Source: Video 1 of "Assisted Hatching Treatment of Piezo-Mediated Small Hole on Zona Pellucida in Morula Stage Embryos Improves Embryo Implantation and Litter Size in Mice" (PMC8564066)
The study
The authors use a piezo-driven micropipette to drill a hole in, or thin an area of, the zona pellucida (ZP, the coat around the embryo) of mouse embryos at the two-cell, four-cell or morula stage. They then compare development, hatching and outcome after transfer to recipient females.

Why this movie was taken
It is a representative demonstration of one of four treatments, "small hole" (SH, intended diameter 10 µm; printed as "SH = 10 µm" in some frames), on a two-cell embryo. Embryos were flushed from the oviducts of superovulated, mated CD1 females. The image is a single greyscale view, with no fluorescent marker described. The methods use a glass holding pipette (outer diameter 80–90 µm; the wide one, left) and a blunt piezo-driven operation pipette (tip about 5 µm; the thin one, right), with repeated piezo pulses applied to the ZP. Each operation took under 30 s; the frame interval is not stated. Scale bar 50 µm.

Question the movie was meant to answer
How is the small-hole treatment carried out, and what happens to the ZP and the two cells during it?

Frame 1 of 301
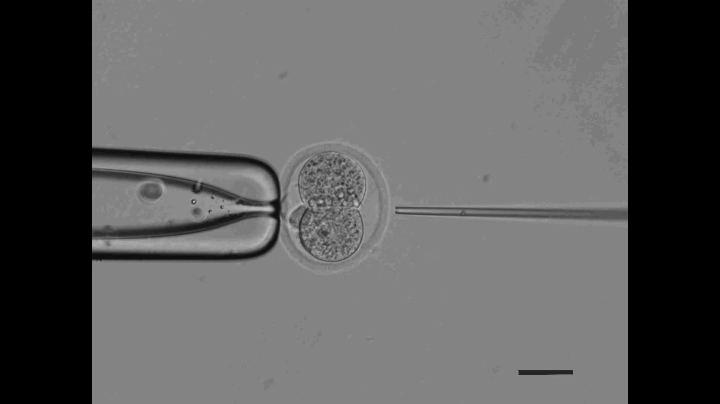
The embryo is at the two-cell stage: two sister blastomeres, the products of the first cleavage, lie pressed together inside the zona pellucida. The zona is an acellular glycoprotein coat, in mouse built from ZP1, ZP2 and ZP3 filaments. From other work, it keeps blastomeres together before compaction and stops the embryo sticking to the oviduct; the blastocyst must later escape it by expansion and proteolysis before implanting. A hole made now would give that later embryo a ready-made exit, but it also breaches the coat while the cells are still only loosely attached. The test here is whether piezo pulses can open the zona locally and spare the blastomeres.

At this point the embryo appears intact. The zona is a continuous ring, both blastomeres have smooth, rounded outlines and evenly granular cytoplasm, and a small body beside the cleavage furrow is probably a polar body. Suction from the holding pipette anchors the zona on that side. The operation pipette stands just off the opposite side, not yet touching, and is aimed level with the cleft between the blastomeres. There the fluid-filled perivitelline space is widest, so a tip breaking through would have the most clearance from either plasma membrane.

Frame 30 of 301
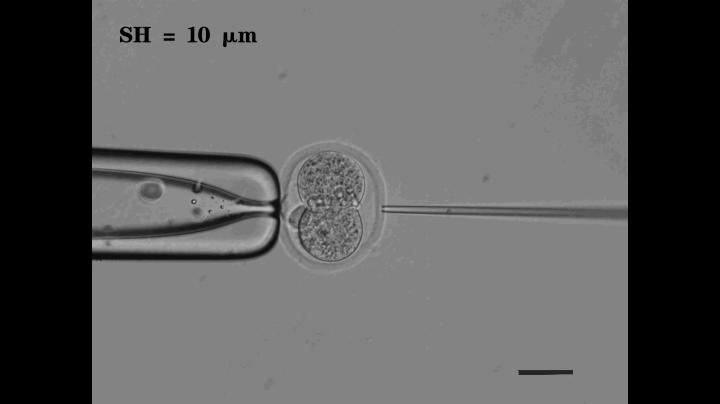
The zona is now being loaded mechanically and mainly yields by bending. The operation pipette closes a gap of about 6 µm, touches the coat about two-thirds of the way through the interval, and then pushes on. By the end, the zona beside the glass has flattened inward by only 2–2.5 µm over a broad arc, while the holding pipette supplies the counterforce on the opposite side. This fits a crosslinked, hydrated filament network, which spreads a blunt push instead of letting the tip simply cut in. That resistance is probably why piezo pulses are needed: rapid, small axial strokes can concentrate stress at the rim of the tip.

The tip itself lies about 4 µm beyond the flattened outer margin, so it may already be biting into the outer layers. A deeper local dent hidden by the glass, or a tip slightly above or below the coat's widest plane, would look similar. Whether pulses have begun cannot be told from these frames.

No hole is visible yet. The perivitelline space narrows on the pipette side but stays open. Both blastomeres keep their rounded outlines and granular cytoplasm and shift less than 1 µm toward the holding pipette, so only a small part of the load reaches them.

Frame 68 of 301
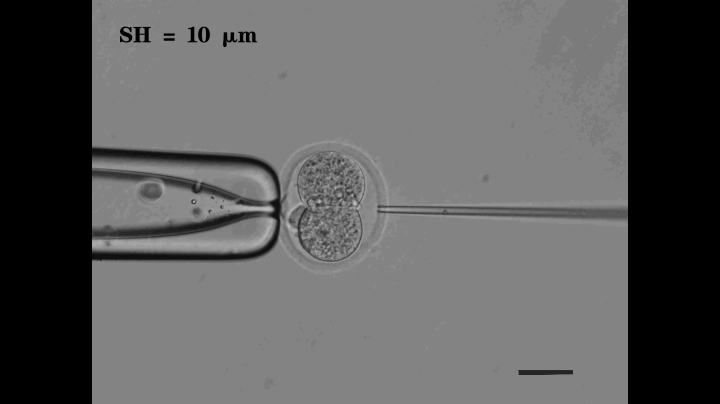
The zona gives way locally, switching from elastic bending to penetration. In the first part of the interval the tip pushes about 4 µm farther in and the coat's dent deepens with it, from a little over 2 µm to about 4 µm. Tip and coat then hold still for roughly 25 frames, so the network carries a steady load without visibly creeping. Near the end, while the tip stays in place, the outer zona snaps back by about 2 µm within a single recorded step, leaving 1.5 µm or so of residual dent. A tip that was only pressing would have to withdraw for the coat to recover, and slow relaxation would not be so abrupt, so the last filaments holding the coat against the tip have probably failed and freed the surrounding intact network to recoil. Piezo pulses are the likely cause, although individual strokes are not resolved. The zona slipping past the tip out of focus is a less likely explanation.

The tip already appeared about 6 µm inside the dented outer margin before the snap, and now lies roughly at the coat's inner surface; a completed breach into the perivitelline space is not clear. Both blastomeres had been carried about 1.5 µm toward the holding pipette and spring partway back at the same step, so the dent did load the cells slightly. They keep their shape, granularity and contact, and fluid still separates the tip from their membranes.

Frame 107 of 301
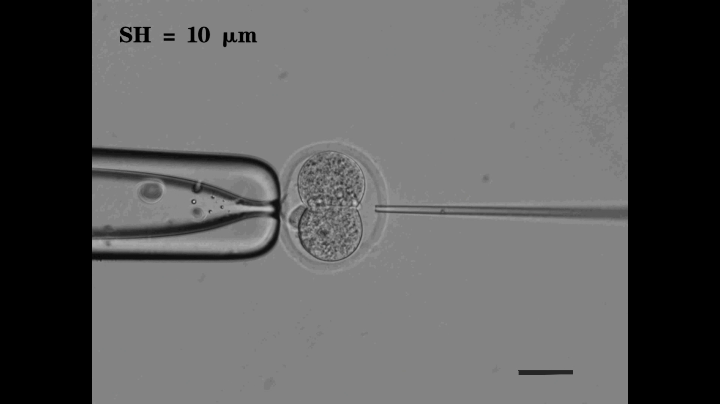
The zona now lets the pipette in without bending, which supports the earlier reading that its filaments were cut rather than just compressed. For most of the interval the tip stays still and the coat keeps its recovered, rounded contour. In the last part the tip advances about 2 µm, and the zona shows no new flattening around it. An intact coat dented visibly under a push before, so the glass is probably sliding along a channel already cut through the network. The tip now seems to lie at or just past the zona's inner surface, probably entering the perivitelline space, though a focus offset leaves full breach uncertain. The hole itself cannot be judged while the pipette fills it.

Both blastomeres keep their outlines, granularity and contact. About 10 µm of fluid still separates the tip from the nearest membrane, so there is no sign of the cutting force reaching the cells.

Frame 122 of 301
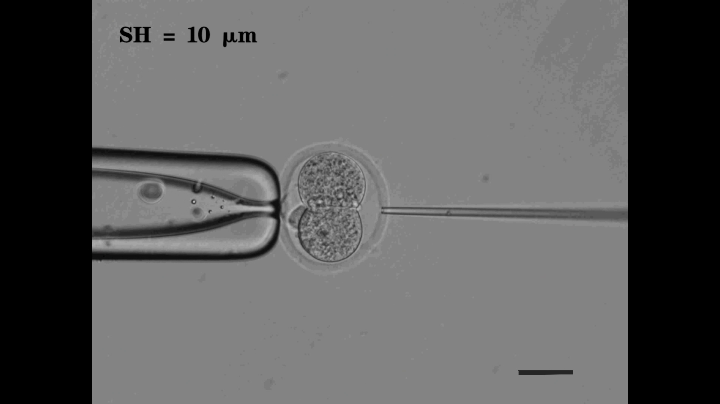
The zona is being unloaded as the operation pipette backs out, and it holds its form around the treated site. Tip and coat stay still for most of the interval. Only near the end does the tip retreat about 6 µm, leaving it roughly level with the zona's inner surface or within its thickness. The adjacent coat appears to follow outward slightly and looks fully rounded. It may have kept a little residual dent, in which case the earlier reading of complete recovery was too strong, or it may be gripping the glass by friction.

No open gap is visible, so a full-thickness hole is still unproven. The tip also shifts sideways by a micrometre or two. Because it is about half the intended hole width, the operator may be repositioning to cut a neighbouring patch, but this is a guess.

The blastomeres keep their shape, contact and granularity, with no sign of lysis, and the perivitelline space in front of them reopens.

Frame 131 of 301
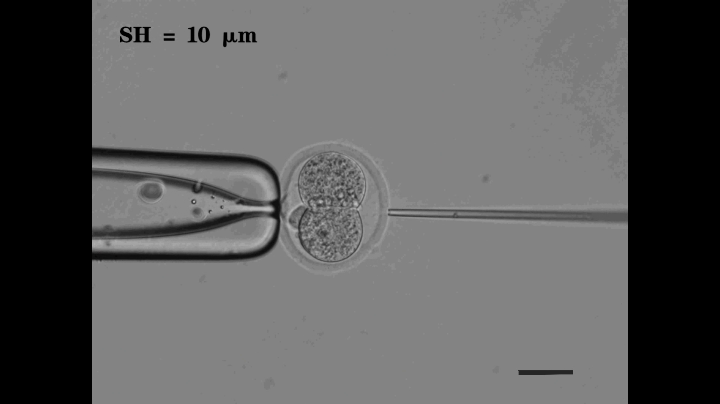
The zona now releases the operation pipette without being dragged, so the glass is no longer gripped by the filament network. The tip backs out about 6–7 µm, roughly the thickness of the coat and slightly faster at first, and ends near the zona's outer surface. The coat meanwhile stays rounded and in place against the holding pipette. This weakens the friction explanation for the small outward movement seen earlier and favours release of a residual dent. An easy exit fits a channel already cut through part or all of the wall, although a tip lying slightly above or below the coat would look similar.

The zona still shows no clear gap where the tip was. A narrow hole could be hidden by focus or low contrast, so a full breach, and the intended 10 µm width, remain unproven.

Both blastomeres keep their outlines, granularity and contact, and the perivitelline space stays open, with no sign of cytoplasm escaping.

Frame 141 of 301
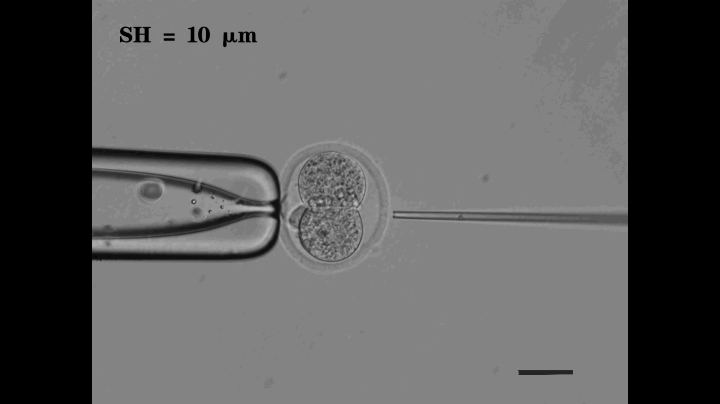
The zona now stands free of the operation pipette and keeps its rounded shape with no load on it, so any cut made so far has not weakened the coat enough to distort it. The tip withdraws slowly by about 4 µm, leaving a narrow strip of medium between glass and coat. The zona neither follows it nor relaxes further, which suggests its elastic recovery was essentially complete before the glass came away.

With the glass out of the way, the zona carries a faint mark where the tip had been: the dark rim along its inner face is paler over a stretch of about 5 µm, close to one tip width. This is probably the first cut seen through a coat of low contrast. The outer margin is not visibly open, and image compression can soften such faint texture, so the mark supports a cut reaching the inner wall without proving a full-thickness hole. The tip also drifts about 2 µm farther sideways, toward the blastomere beside the polar body, and ends about 4–5 µm to the side of the first entry. This could be preparation for widening the cut, but the movement alone cannot show that.

Both blastomeres remain unchanged in outline, granularity and contact, with no visible damage after withdrawal.

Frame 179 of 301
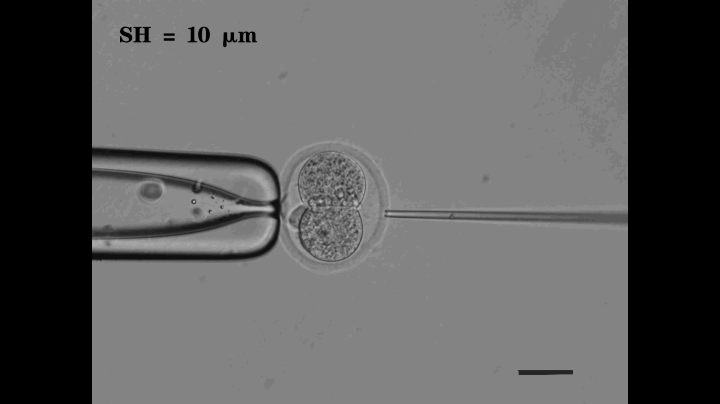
The zona takes the operation pipette a second time, now with no visible elastic resistance. The tip waits briefly, then advances by about 7 µm with a short pause, crosses the strip of medium and reaches the coat near mid-interval, ending some 3–4 µm inside its outer margin, up to about halfway through the wall. On the first approach the coat flattened visibly under the glass; this time its contour does not move measurably.

This entry lies about 4 µm to the side of the first, more than half the width of the glass, so the tip meets a mixture of severed network and neighbouring wall that the first pass did not cross. Easy passage therefore cannot be explained simply by re-entering the old channel. Fresh piezo cutting during this advance is likely, perhaps helped by the free edge left beside it, though individual pulses are not resolved and a tip lying slightly above or below the coat could look similar. Two overlapping cuts side by side would be a way to widen a hole made with a tip half the intended width, but a full-thickness breach remains unproven.

Both blastomeres keep their rounded outlines, granularity and contact, and the perivitelline space is not compressed, so no load appears to reach the cells.

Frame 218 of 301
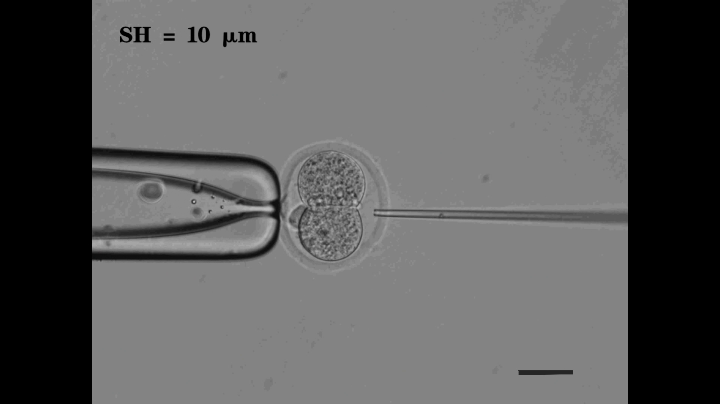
The zona now offers almost no resistance through its full apparent thickness, the strongest evidence so far that a channel runs right through the coat. The operation pipette moves inward by about 10 µm, steadily at first and then slowing, until its tip lies several micrometres beyond the zona's inner surface, apparently in the perivitelline space. The zona keeps its round contour beside the glass, whereas the intact coat flattened under a shorter push. The embryo is not pushed against the holding pipette either, as expected if the glass is sliding through severed network. Pulses during this pass may have completed the cut, but they are not resolved. A tip riding above or below the coat is less likely but not excluded, and hole width cannot be judged while the glass fills it.

The blastomeres keep their outlines, granularity and contact. Roughly 10 µm of fluid still lies between the tip and the cells, and the slowing advance would help preserve that clearance.

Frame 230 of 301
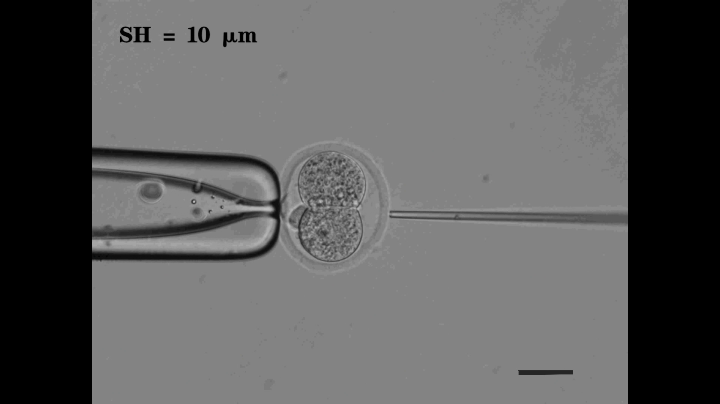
The zona releases the operation pipette across its full apparent thickness while holding its shape, as expected if the glass is sliding back along a channel already severed through the filament network. The tip retreats about 14 µm in all, speeding up as it goes: the move out of the perivitelline space is slower, and the outer part of the wall is crossed at more than twice that rate, ending at the coat's outer margin. The coat is not drawn outward into a peak and shifts by less than 1 µm, so little friction grips the glass even during the faster exit. Easy entry and exit both support a through-channel, but a tip passing above or below the coat would behave the same way.

As the glass leaves, the zona's dark inner rim is paler and smoother at the treated site, over roughly 12–15 µm of arc, well beyond the width of the tip. This fits a cut widened by working at two neighbouring positions. The change is faint and the outer margin shows no sharply open gap, so the hydrated network may close partly around the cut, or the hole may lie partly out of focus.

Both blastomeres stay rounded, granular and in contact, with no cytoplasm escaping after the deepest entry.

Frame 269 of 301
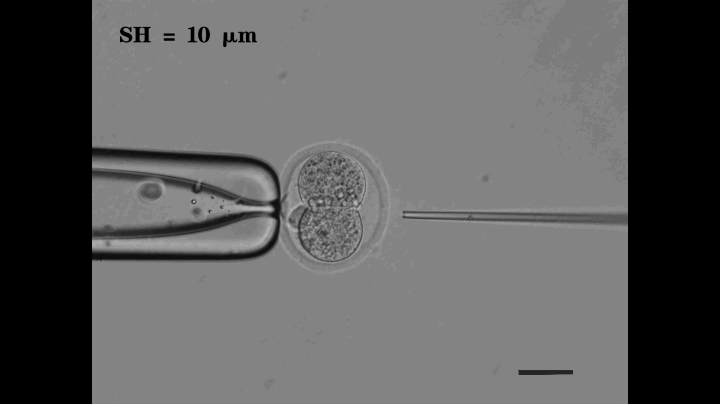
The zona now stands unloaded and keeps its round shape, with no gaping, tearing or delayed sagging around the treated site. The operation pipette backs about 12 µm farther into the medium during roughly the first 40% of the interval, then stays still. For the rest of the time the coat could relax freely but does not, so whatever was cut remains a local defect in a network that still carries its own shape.

That roundness does not tell us whether the hole is complete. From other work, the zona is permeable to large macromolecules, including antibodies and enzymes (PMC8391237), so the perivitelline space would not be expected to collapse like a punctured balloon. The paler stretch of inner rim at the treated site persists unchanged with the glass well clear, so it is not a shadow of the pipette. It is somewhat wider than the intended 10 µm, but its edges are faint and its depth through the coat is unknown, so it marks the treated zone rather than measuring the hole. The through-channel rests on this mark together with how easily the glass went in and out.

Both blastomeres keep their smooth outlines, granularity and contact, and nothing escapes toward the treated site. This argues against immediate lysis but says nothing about later development or hatching.

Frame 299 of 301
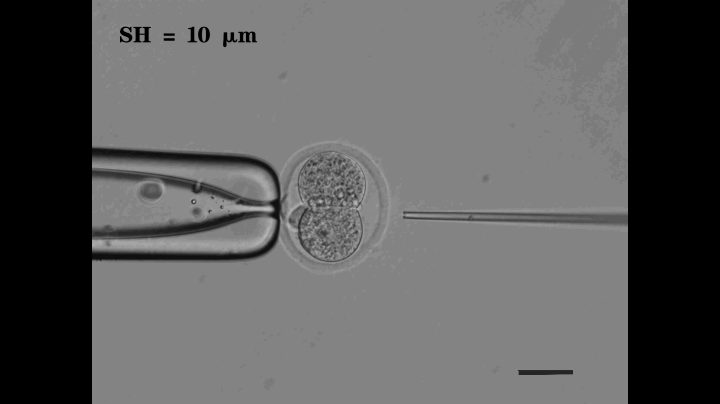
The embryo did not visibly change: with the operation pipette parked in the medium, the zona keeps its round contour and its faint pale mark, and both blastomeres hold their outlines, granularity and contact. The treated coat is therefore mechanically stable without load, at least over this short time, and the cells show no delayed swelling, blebbing or lysis, as might follow a torn plasma membrane.

Taken together, the movie shows a coat that first dented under the glass, snapped back around it while the tip stood still, and later let the tip in beside the first entry and out again without bending. This is best explained by local severing of the filament network, probably by piezo pulses at two overlapping positions, while the perivitelline fluid kept the tip away from the cells. The pale stretch of inner rim, about one tip width after the first pass and roughly 12–15 µm after the second, supports that reading. A through-hole is likely, but an opening clear through the coat is never sharply resolved, and the label's 10 µm cannot be checked precisely here. Whether the opening helps a later blastocyst hatch, or harms development, lies beyond this recording.

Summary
The zona pellucida behaves as an elastic filament network that resists a broad push but gives way locally, while perivitelline fluid separates the tip from the two blastomeres. The frame interval is unknown, so times are frame numbers. The blunt tip touched the coat near frame 20. The coat beside it dented about 2 µm by frame 30 and about 4 µm by 41, held there, and then snapped back by about 2 µm between frames 65 and 66 with the tip stationary, probably because filaments under the rim had been severed. The tip lay near or past the inner surface by 107, then withdrew (122–141). A second pass, about 4 µm to the side of the first, entered from about 159 and appeared to reach the perivitelline space by 218 with no measurable denting. The glass left by 230, and the coat stayed round to the end.

Both blastomeres kept their outlines and contact throughout. They shifted at most about 1.5 µm toward the holding pipette at the deepest dent, and mostly returned. A residual dent of about 1 µm remained at 107; at 218 it was 0.5 µm or less.

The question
The movie answers this in large part. It clearly shows the mechanical sequence: the holding pipette anchors the coat, the thin pipette approaches over the perivitelline space, and two side-by-side entries and withdrawals follow (frames 1, 107, 141, 218, 299). The coat dents, recovers around the glass, and finally stands round without tearing. The cells show no lysis, leakage or lasting deformation. Individual piezo pulses are not resolved. The zona keeps a faint mark: its dark inner rim is paler over about 5 µm after the first pass and roughly 12–15 µm after the second. This supports a through-hole near the intended size, but the opening is not sharply resolved, so its completeness and exact width are not established. The movie cannot address later development or hatching.

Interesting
1. The second entry lies about 4 µm to the side of the first. Two overlapping cuts by a narrow tip could produce a hole near 10 µm, and the pale stretch of rim widens after the second pass as this predicts. I am confident of the offset, moderately so of its purpose. Imaging labelled zona in three dimensions after one and two passes would test this.

2. The coat dented on the first pass but not on the second, although the second met partly fresh wall. Pulses may have begun earlier relative to contact, or the free edge of the first cut may have eased the second. Confidence is low, because pulses are not recorded. Logging pulse times against tip position would distinguish these.

3. The snap-back takes one recorded step after a steady load held for about 25 frames, and the blastomeres move partway back with it. This favours sudden failure of filaments over slow relaxation of the network, with moderate confidence. High-speed imaging with force sensing on the pipette would show whether one pulse or several caused it.

